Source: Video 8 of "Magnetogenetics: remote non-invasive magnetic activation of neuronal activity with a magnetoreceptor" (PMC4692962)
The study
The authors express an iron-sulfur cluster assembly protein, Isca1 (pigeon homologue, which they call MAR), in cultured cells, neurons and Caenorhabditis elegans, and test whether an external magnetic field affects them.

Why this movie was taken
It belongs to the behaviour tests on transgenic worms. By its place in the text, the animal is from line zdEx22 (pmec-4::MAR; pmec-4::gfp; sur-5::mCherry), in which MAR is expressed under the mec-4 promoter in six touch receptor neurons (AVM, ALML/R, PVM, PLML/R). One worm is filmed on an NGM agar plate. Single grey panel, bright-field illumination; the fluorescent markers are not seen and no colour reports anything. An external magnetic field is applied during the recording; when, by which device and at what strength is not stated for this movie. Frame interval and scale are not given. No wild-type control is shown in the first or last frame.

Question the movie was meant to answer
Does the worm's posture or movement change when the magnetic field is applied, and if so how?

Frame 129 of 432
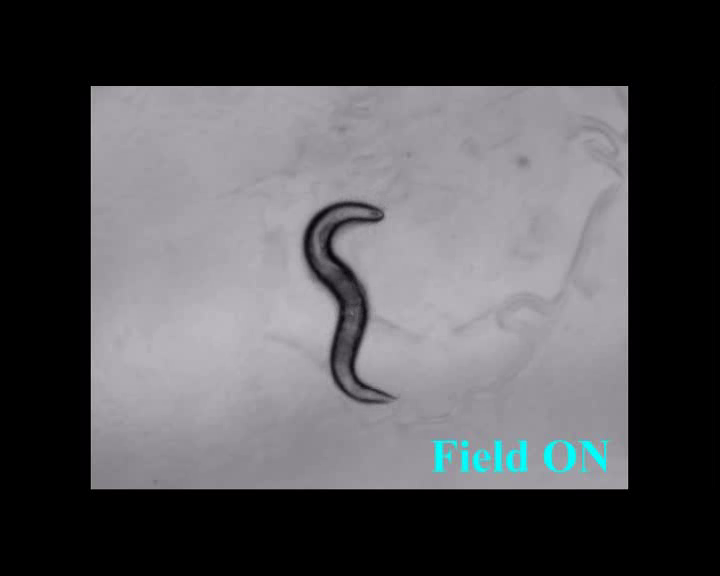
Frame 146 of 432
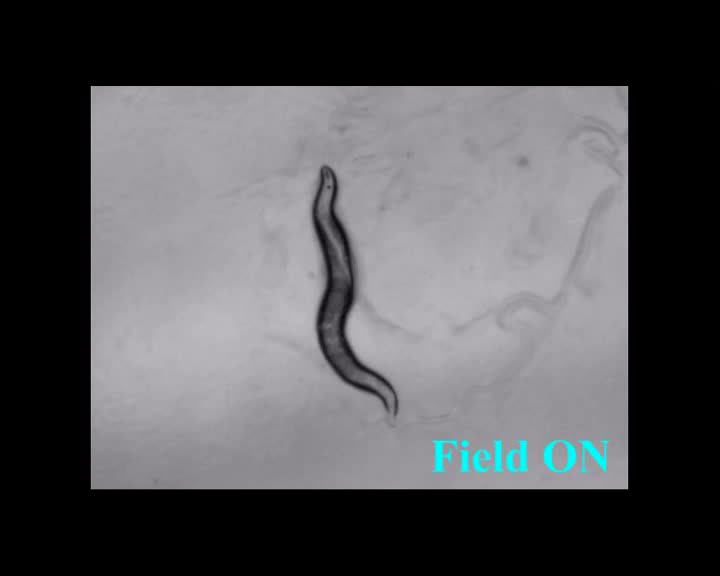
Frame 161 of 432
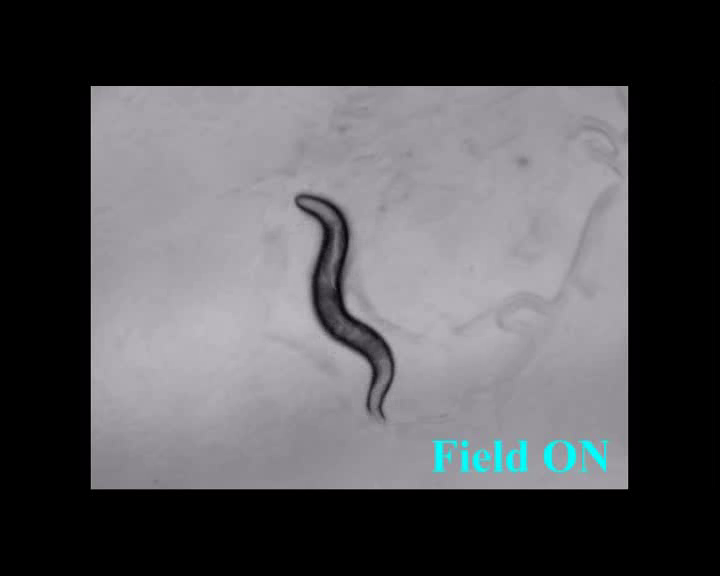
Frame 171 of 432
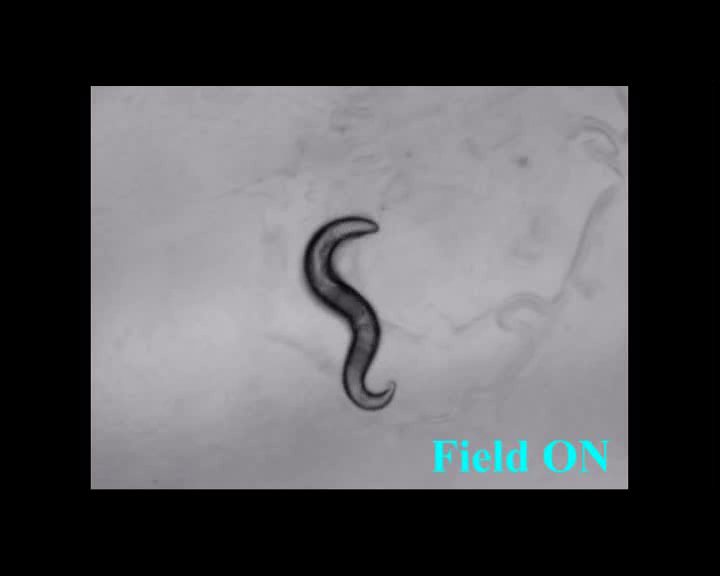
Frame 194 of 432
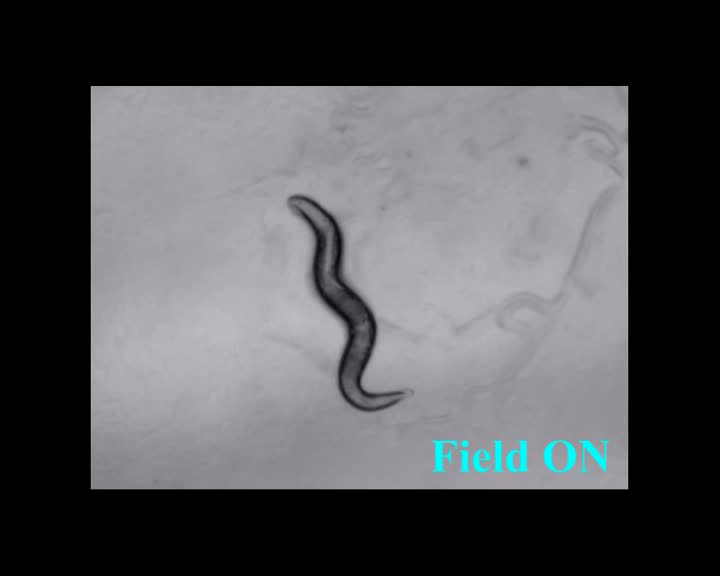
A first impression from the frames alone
Largest backward body wave of the movie begins a few frames after the Field ON label. Seen: small headward bend shifts start five to eight frames after the label. By 136-146 a new tail bend has formed, and the backward wave runs until about 190, covering more than a full wavelength; unlabelled backward shifts stayed below about 9% of body length. Established: ALM/AVM touch neurons favour AVA-led reversal, and joint touch-neuron stimulation mainly raises reversals. Inference: the timing fits touch-neuron excitation, but a spontaneous reversal, substrate vibration from the field device, warming, or the contested endogenous AFD magnetic sense would look the same. Agar marks do not jump with the label, so gross plate movement is unlikely, but fine vibration is not excluded.

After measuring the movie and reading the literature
Worm waves backward in place after field label
In one worm at one "Field ON" caption, the longest backward body wave of the movie followed, but the worm hardly moved, a small backward shift had come before the caption, and with no sham or control worm the cause is untested.

The decisive tests cannot be run on these files: there is no sham onset, MAR-free worm, calcium record or vibration record. What follows concerns one worm and one label.

A worm crawls backward by sending bends from tail to head. Here the longest such wave does follow the "Field ON" label. The curvature pattern moves headward by 0.74 body lengths between frames 114 and 187, about 1.2 cycles, with steady motion from frame 120-121. No other 73-frame window is so backward.

Three findings limit the claim. First, the worm was not at rest. Activity rose from about frame 53, and a backward shift of 0.05 body lengths came before the label, followed by a stall. Whether this belongs to the same reversal depends on the threshold: small thresholds put the main start at 117-120, larger ones at 99-101. Second, the wave is the longest of six but not the fastest; reversals at 224-241 and 266-274 have no new onset. Third, the worm hardly travelled: 0.085 body lengths for a wave of 0.69, a ratio of 0.12, confirmed by a second centroid measure. In Video 7 the ratio is 0.72-0.92. Other waves in this worm slip too, so slip is not tied to this wave.

Evidence against chance must be stated. In Video 7 both labels are followed by a reversal after 11-13 frames, making three of three labels in two movies. The chance for a random frame is about 0.1 each. But movies and timing may have been selected, and any cue from the device would do the same. The agar moved less than 0.02 pixels; fast vibration and warming are untested.

The source paper claims withdrawal at field onset for this line, so the basic event is its own claim. It calls this movie a dramatic omega movement. The most bent posture, frame 178, has its ends 0.44 body lengths apart and opposite bends: not a closed omega. The paper scores a response only with a quarter body length of travel (Fig 5f); by mid-body displacement this worm falls short. Supplementary figure 4 shows expression only.

Light on the same six neurons increases reversals (PMC8827482), so the direction fits touch-neuron activation, but so would a plate tap. Cell responses through MAR were not replicated (PMC5352684; PMC5470037).

My judgement (inference): spontaneous reversal with selected timing, 47%; non-magnetic device cue, 37%; MAR-dependent excitation, 9%. What is left as new is small: in this movie a slipping backward wave has been presented as an omega.

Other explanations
1) Response to a non-magnetic cue of the device (vibration, warmth, a hand or magnet near the plate), about 37%. For: 3 of 3 labels followed by backward motion; plate tap usually gives a reversal (PMC8827482); a heat pulse changes wave velocity within a second (PMC2276863). Against: no plate shift above 0.02 px (fast or vertical vibration is invisible); the authors report no wild-type response, without numbers.
2) MAR-dependent touch-neuron excitation, about 9%. For: direction fits; joint anterior and posterior light stimulation raises reversals; 3 of 3 labels. Against: no control worm, no calcium record, no replication in cells.
3) Endogenous magnetic sense (AFD), about 4%. Contested (abstracts only); the authors say wild type did not respond.
4) Label placed inaccurately or edited, about 3%. Not testable. By eye, the Fig 5e 0 s outline resembles Video 7 frame 367 rather than either label onset; no overlap score was computed.

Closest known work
Nearest: PMC4692962 (opened), the source paper; same line and same claim of withdrawal at field onset. Left as new: only the measured slip and the posture correction for this one movie.
PMC8827482 (opened): Chrimson in the same six touch neurons under mec-4; simultaneous head and tail light increases reversals. Differs: light, many stimuli, controls. It shows light can reach head and tail neurons together, unlike the source's statement.
PMC2276863 (opened): wave phase on agar, with spontaneous forward, backward and pause states; a heat pulse changes phase velocity. No magnetic field.
PMC5352684 (opened): no calcium response to field in MagR cells; suggests heating and spontaneous firing. The passages read concern cells, not worms.
PMC5470037 (opened): commentary; ISCA1 claims improbable, not reproduced in the authors' laboratory.
PMC5016093, PMC5898909, PMC9985618, PMC4525075: search abstracts only. My searches found no published worm replication of mec-4::MAR.

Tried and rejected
Plate jump, focus or light change at the label: not found. Splice at the label: not found. A single run starting clearly before the label: not robust, depends on threshold. Label-locked background shift in MOESM11: about 0.2-0.3 px amid compression jitter; re-rendering could do it, so not used. Latency in seconds: no reliable time base. Video 7 tail is lost in textured agar, so the front 0.8 L was used for the wave. Closed omega turn: rejected on posture.

